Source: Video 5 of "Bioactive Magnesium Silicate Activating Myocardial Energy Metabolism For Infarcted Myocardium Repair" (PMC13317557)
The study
The authors mix magnesium silicate particles of three shapes into a gelatin methacryloyl (GelMA) hydrogel, 3D-print it with heart muscle cells from newborn rats, and test how particle shape and amount affect the cells and the patches.

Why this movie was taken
It is part of the test of patch function in culture. It is a microscope video with no fluorescent marker described; the paper gives no meaning to the pink colour. Patches are printed as a macro-porous network, with filaments 1.2 mm apart by design. Seven labelled panels: top, GelMA alone; middle row, 2% particles (2IR irregular, 2NS nanospheres, 2NT nanotubes); bottom row, 4% (4IR, 4NS, 4NT). Percentages are relative to GelMA mass. No clock or scale bar is visible; frame interval is not stated.

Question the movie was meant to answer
Do the patches contract, how regularly and over how much of the visible area, and do the panels differ?

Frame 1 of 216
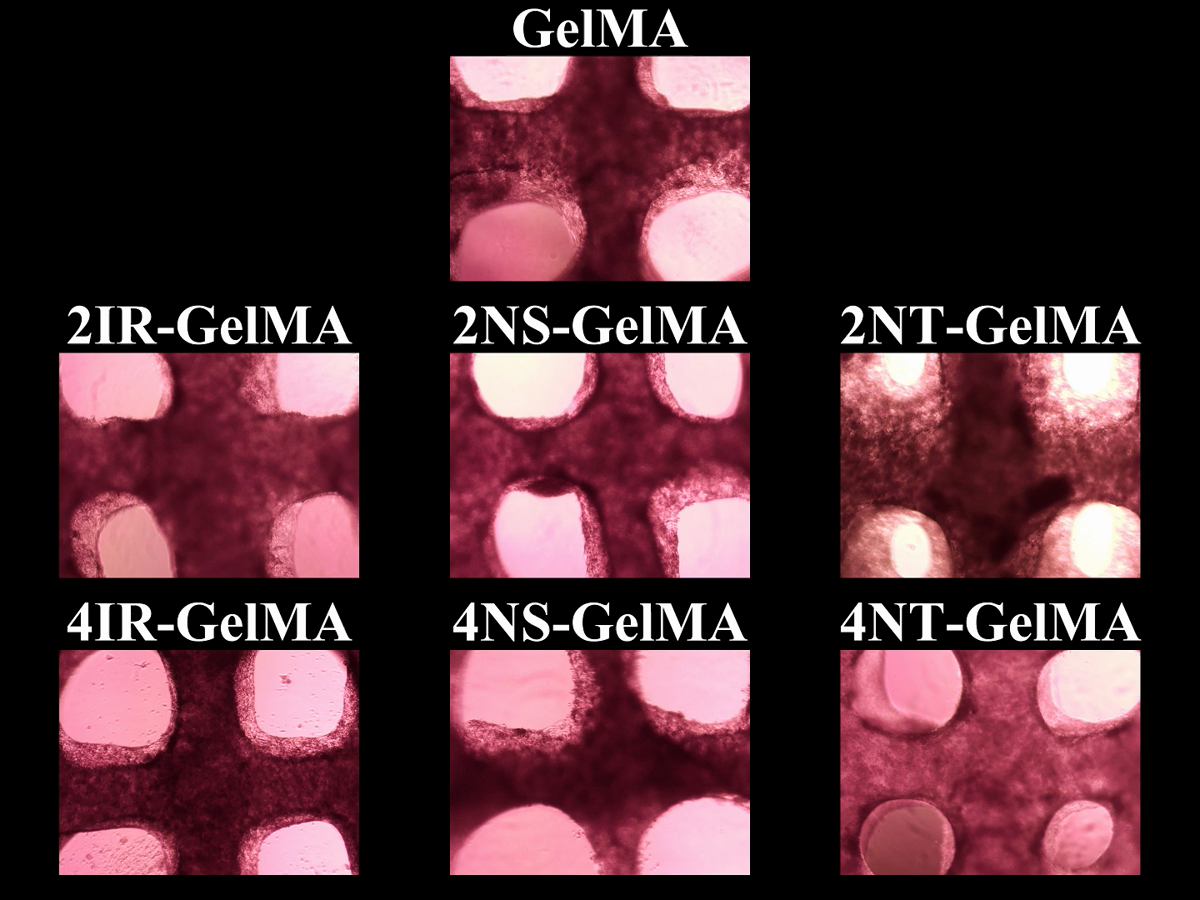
Each panel shows a small piece of engineered heart tissue, in which newborn rat cardiomyocytes are held in crossing GelMA filaments around open pores that let medium reach the cells. In cardiomyocytes generally, an action potential admits calcium, which triggers more calcium release from the sarcoplasmic reticulum, and myosin then pulls on actin to shorten the cell. Neighbours joined by gap junctions can pass the excitation on and beat together, whereas isolated cells beat at their own pace. Contraction should therefore appear as rhythmic tugging of the filaments and pore edges, and its reach and regularity would indicate how well the cells are coupled. The comparison asks whether magnesium silicate shape and dose change this.

By day 7, according to the caption, all seven lattices still hold open pores. The filaments are dense and mostly opaque at their crossings, thinning to granular rims where cells are probably packed near the surface; the 4NS rims look fringed, perhaps with cells reaching outward. The 4NT filaments look broader and paler around smaller pores, and 2NT has wide, translucent pore margins. Gel thickness, particles, focus and lighting also affect this contrast, so it does not measure cell density. A single frame cannot show which patches beat.

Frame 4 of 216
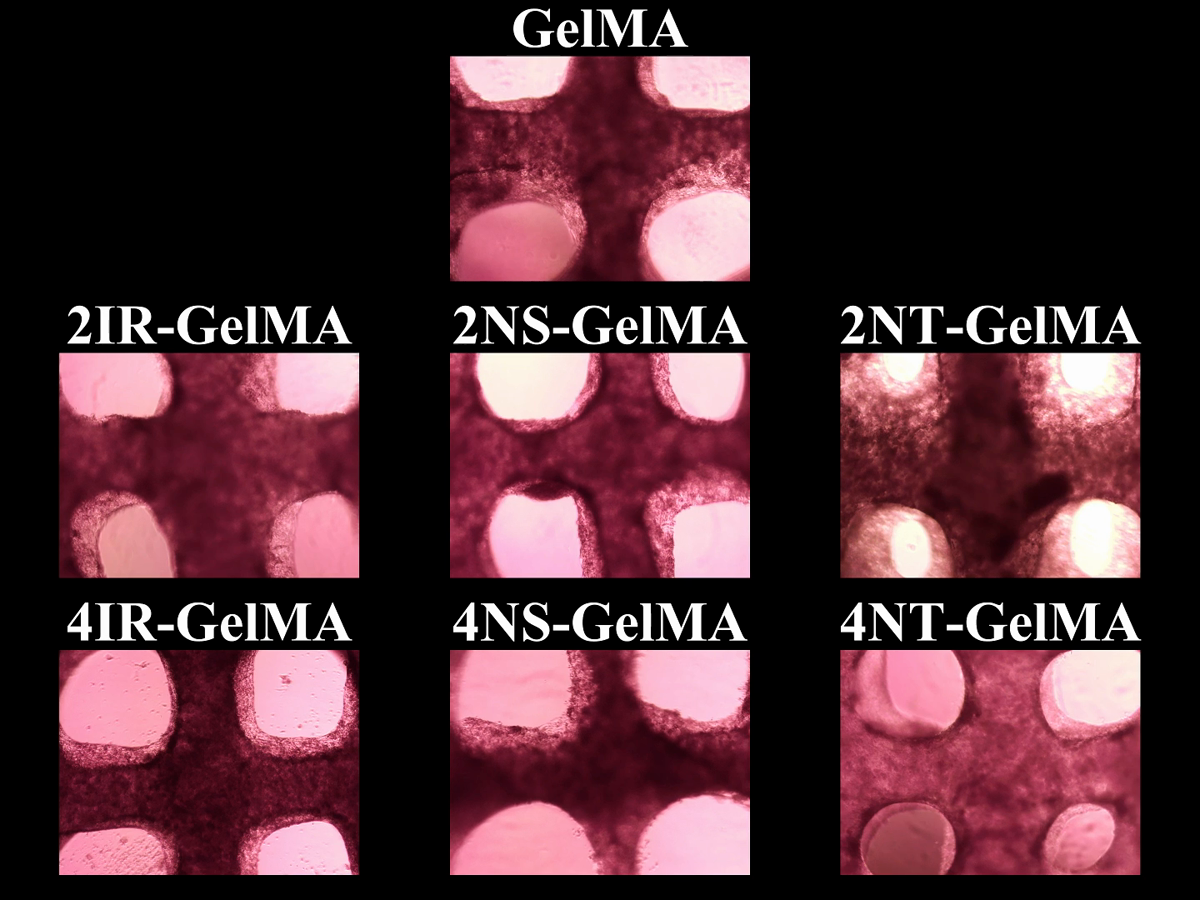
The cardiomyocytes in most patches are probably already pulling on their filaments, because six of the seven lattices shift measurably within three frames, too quickly for cell migration or gel remodelling at ordinary playback speed. In 2NS the upper pores shift right while the lower ones shift left and down, by roughly 2% of the distance between pores. In 4NS all four pores rise, and the upper pair also moves left. The 4NT pores go down and right together, the 2NT pores rise with the upper pair moving left, and the upper 2IR pores rise about 1%. GelMA shifts slightly, and 4IR by no more than about 0.2%.

Pores at the same height move together, so the upper-lower difference may arise because the camera reads the field row by row; it is not good evidence of shear. In 2NT the two sides of the field move by different amounts at the same height, which better fits local deformation. A filament can be towed without every cell in it contracting. Two time points cannot separate contraction from relaxation, or show rhythm.

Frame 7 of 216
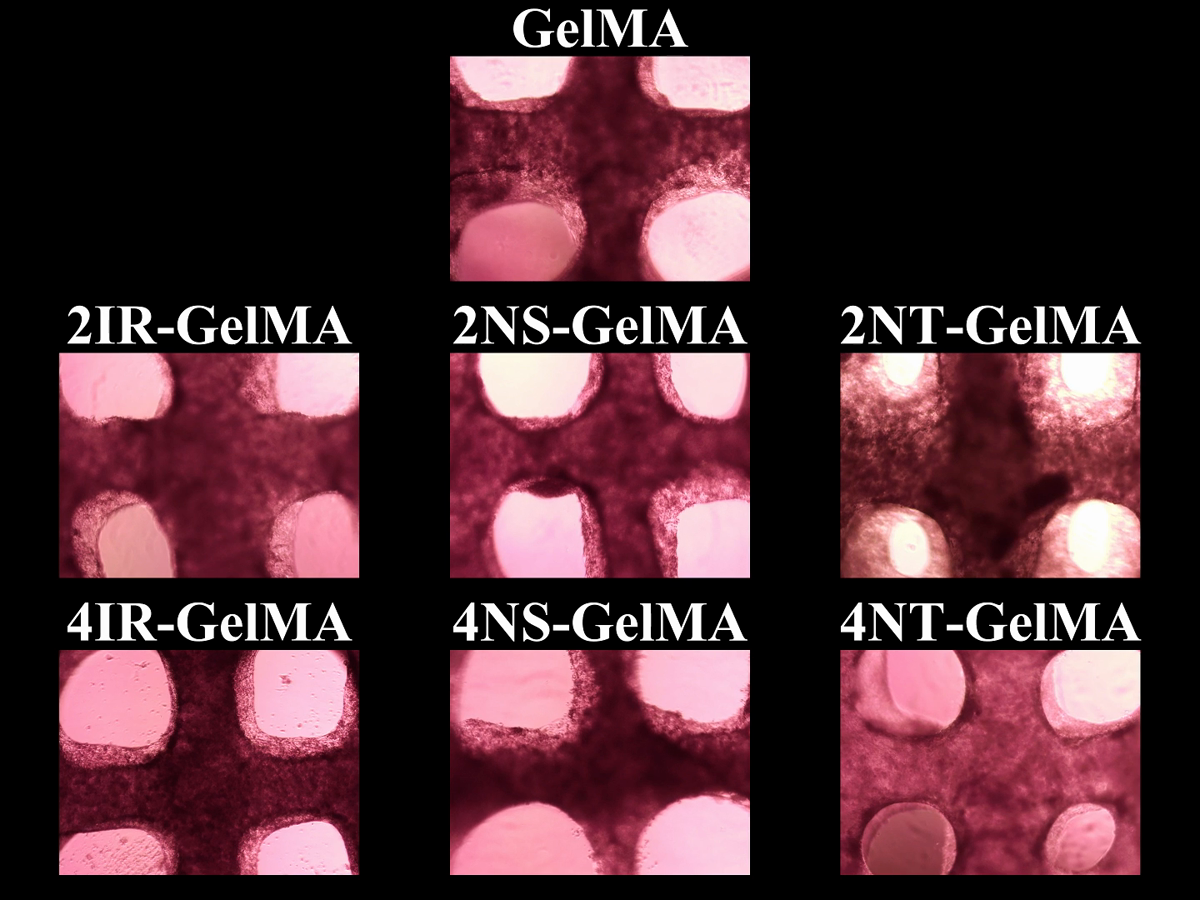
The patches are partway through a movement, and several are already coming back. Both lower 2NS pores, which had moved left, return right and up almost to where they began, while the upper pores carry on to the right, to nearly 3% of the distance between pores. A quick return suits cardiomyocytes relaxing as calcium is pumped back into the sarcoplasmic reticulum, with the stretched gel helping to restore the filament, although it does not show which direction is the active pull.

The upper 4NS pores come partly back down and right, the upper 4NT pores rise again, and the upper 2IR and 2NT pores drop back. The lower pores of these patches follow a different course: those of 2IR are still rising. If the camera reads the lower rows before the upper ones, the two ends are simply seen at different moments of the same beat, and no sequence of cell activation need be involved. GelMA barely moves and 4IR changes only minutely. One partial return does not establish a rhythm.

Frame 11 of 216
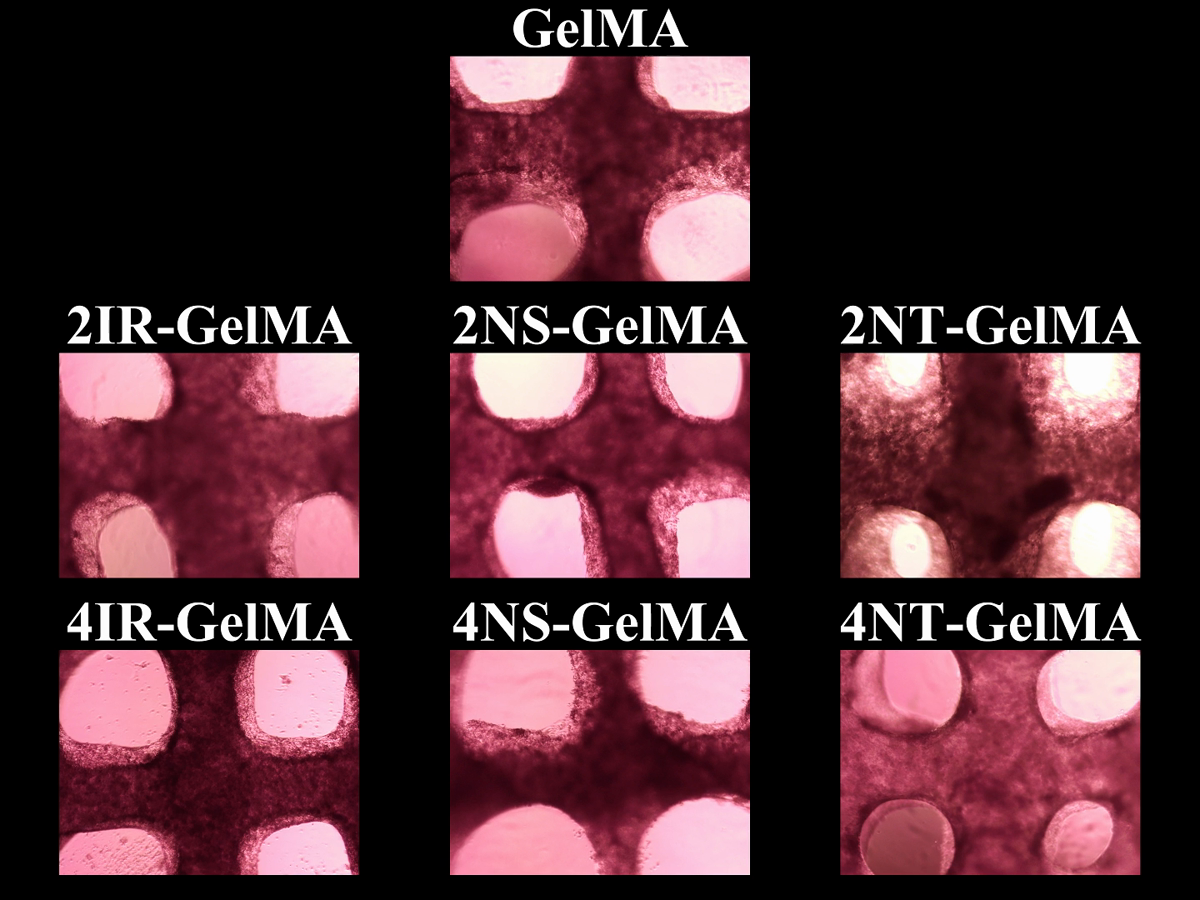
The cardiomyocytes in the nanosphere and nanotube patches have probably completed a contraction and relaxation cycle, because all four lattices are back close to their opening positions. In 2NS the upper pores swing back left while the lower ones, already home, stay put. In 4NS all four pores move down and right. The 4NT pores move up and left, the upper ones further, and the 2NT pores move right, with the lower pair dropping as well. A complete, reversible excursion fits beating better than one-way drift.

The lower 2IR pores also drop back, so that patch has made an excursion too. GelMA now shows its first clear pull: its pores move down together by about 1% of the distance between them, just when the nanosphere patches are returning, so it is probably at a different point in its beat or runs at another rate. 4IR moves only minutely. All patches change at the same movie frames because the assembled video holds each image for three or four frames, so shared steps say nothing about synchrony between patches.

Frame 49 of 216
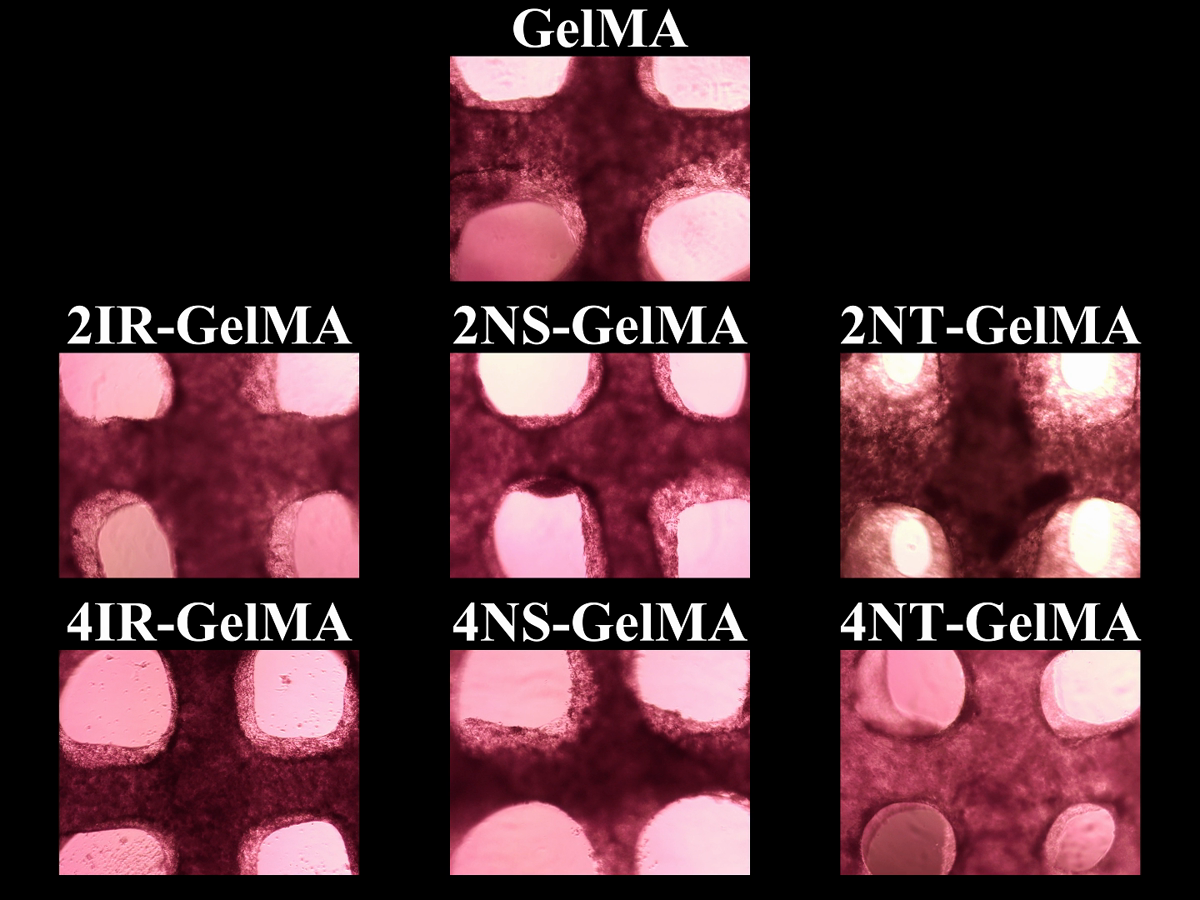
The cardiomyocytes keep beating in at least six patches, and the gel keeps springing back without lasting change. Pore size, filament width and the granular rims stay the same over several cycles, so the deformation is elastic rather than a progressive tightening of the lattice. The same displaced states recur: in 2NS the upper pores sit to the right again, and in 4NS all four pores are again up and to the left. A repeated direction suggests that the same cells pull against the same anchor points each time.

The patches do not share one rate. Over this stretch the nanosphere and nanotube patches repeat about every ten or eleven movie frames, whereas 2IR repeats about every fourteen and GelMA about every fifteen. Different rates argue against a shaken microscope or one looped clip, and suit separate tissues with their own pacemaking cells. The lower 2IR pores have now risen about 1% of the pore spacing, and the GelMA pores have risen back from their earlier pull. 4IR also moves, by about 0.3%, too little to judge by eye; its cells may be few, poorly coupled or too weak to bend the gel.

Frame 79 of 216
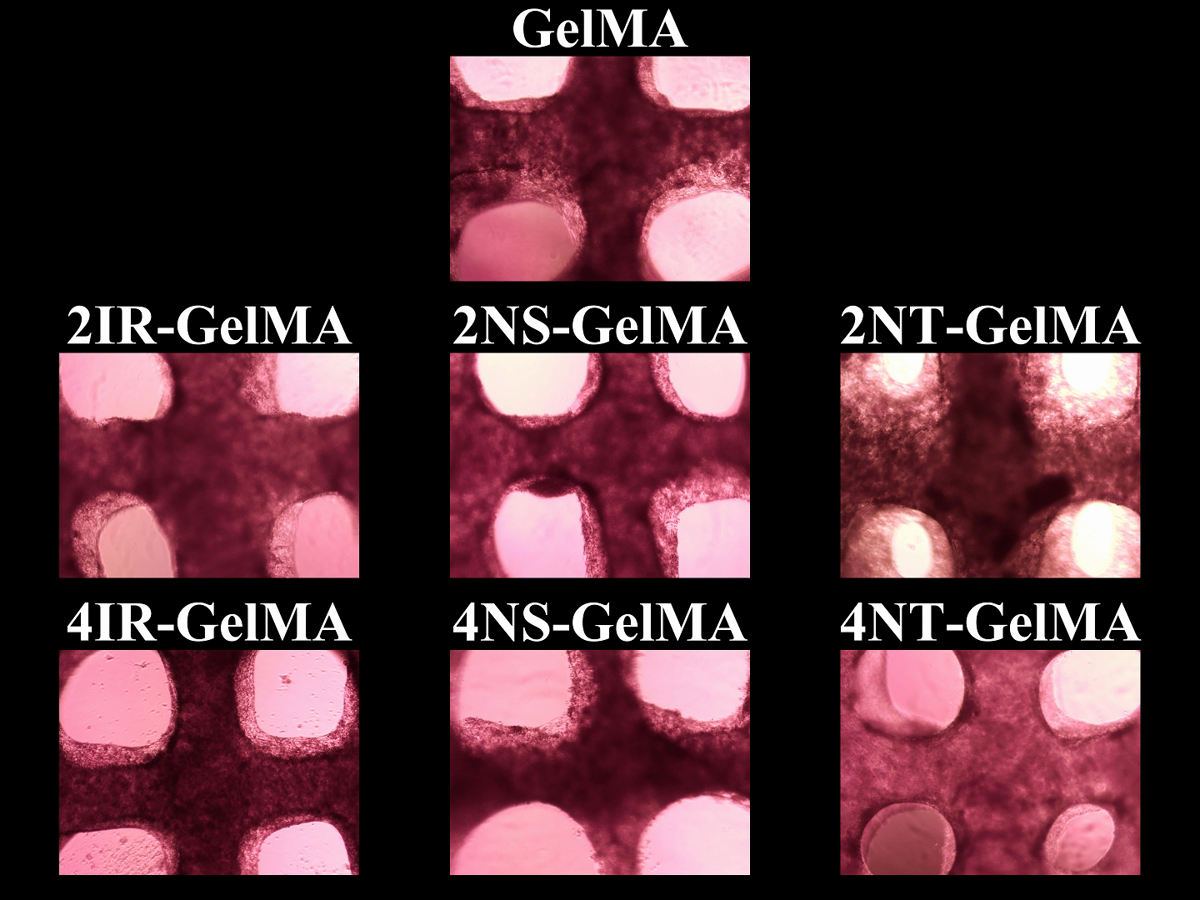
The patches have settled into a steady mechanical state, with no lasting change over these beats. The cardiomyocytes in 2NS still swing their lattice by about 3% of the distance between pores, and the 2NS and 4NS pores return to almost the same outlines. The lattices are neither tightening nor tearing, so the gel is still storing and returning the small strain of each beat. This also suggests that the cells can keep restoring calcium and ATP between beats.

The nanosphere and nanotube patches repeat about every ten or eleven movie frames, but without a frame interval this gives no beating rate. The 2IR filaments contract too: they rise briefly in each cycle by about 1% of the pore spacing and spend longer at rest. GelMA pulls downward by a similar small amount, and 2NT moves about as far as 4NS. 4IR makes the smallest movement, near 0.3%. Weak movement could reflect few contracting cells, poor coupling or a stiffer local gel, so it does not by itself show a particle effect.

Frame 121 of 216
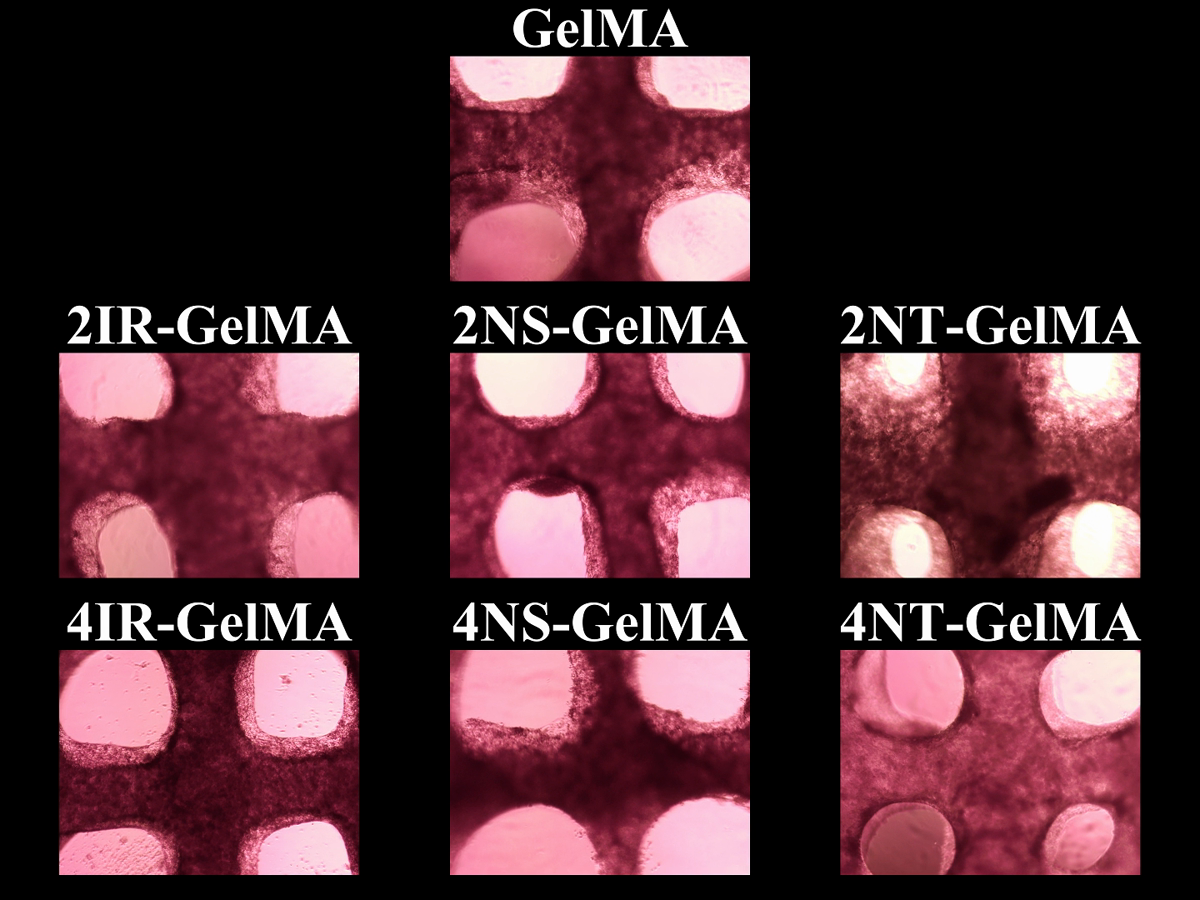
The cardiomyocytes keep deforming their filaments in a reversible way, with no sign of fatigue, tearing or lasting gel contraction. Across many beats all seven lattices hold the same pore shapes and granular rims. The upper 2NS pores now sit slightly farther left over almost unchanged lower pores, which fits a different phase of the beat rather than remodelling.

The lower 2NS pores again return before the upper ones. The same order appears across the patches, with tissue at the same height moving together, so it is best explained by the camera recording the lower rows first, not by excitation travelling through each lattice. It therefore says nothing about how well the cells are coupled.

The 4NS pores still swing by about 2% of the distance between pores, at intervals of ten to eleven movie frames. The lower 2IR pores rise and fall once more in these frames, and GelMA makes its brief downward pull, so both patches are beating. The small 4IR movement continues, which means that some of its cells probably contract as well.

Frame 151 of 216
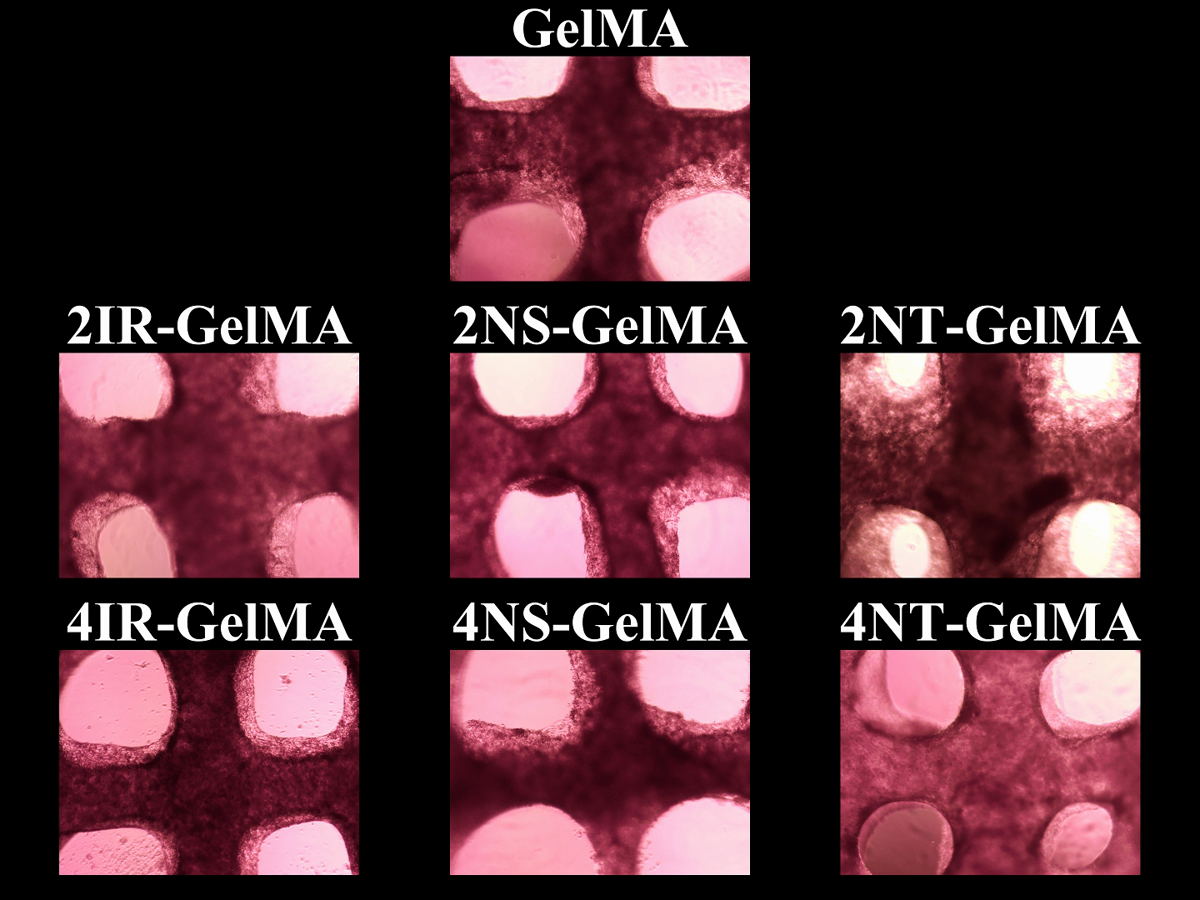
The cardiomyocytes in all seven patches are still loading and unloading the same elastic lattices, and nothing has accumulated since the last note. The patches keep their pore shapes, filament widths and granular rims, so I see no tightening, tearing or clear loss of contraction.

In 2NS the lower pores shift left by about 2.5% of the distance between pores and are back near their earlier position by the end. Their apparent pause while displaced is only one image held for three frames, so it does not reveal a sustained contraction or the speed of shortening. The 4NS pores make an excursion of about 2%, and the lower 2IR pores rise and fall by more than 1%.

The 2NS cycle again takes about ten movie frames. Because GelMA and 2IR keep their own longer cycles, a regular rhythm in each tissue is likelier than a repeated clip. 4IR moves least; its image also freezes briefly near the end, so a missing beat there would not mean that its cells had stopped.

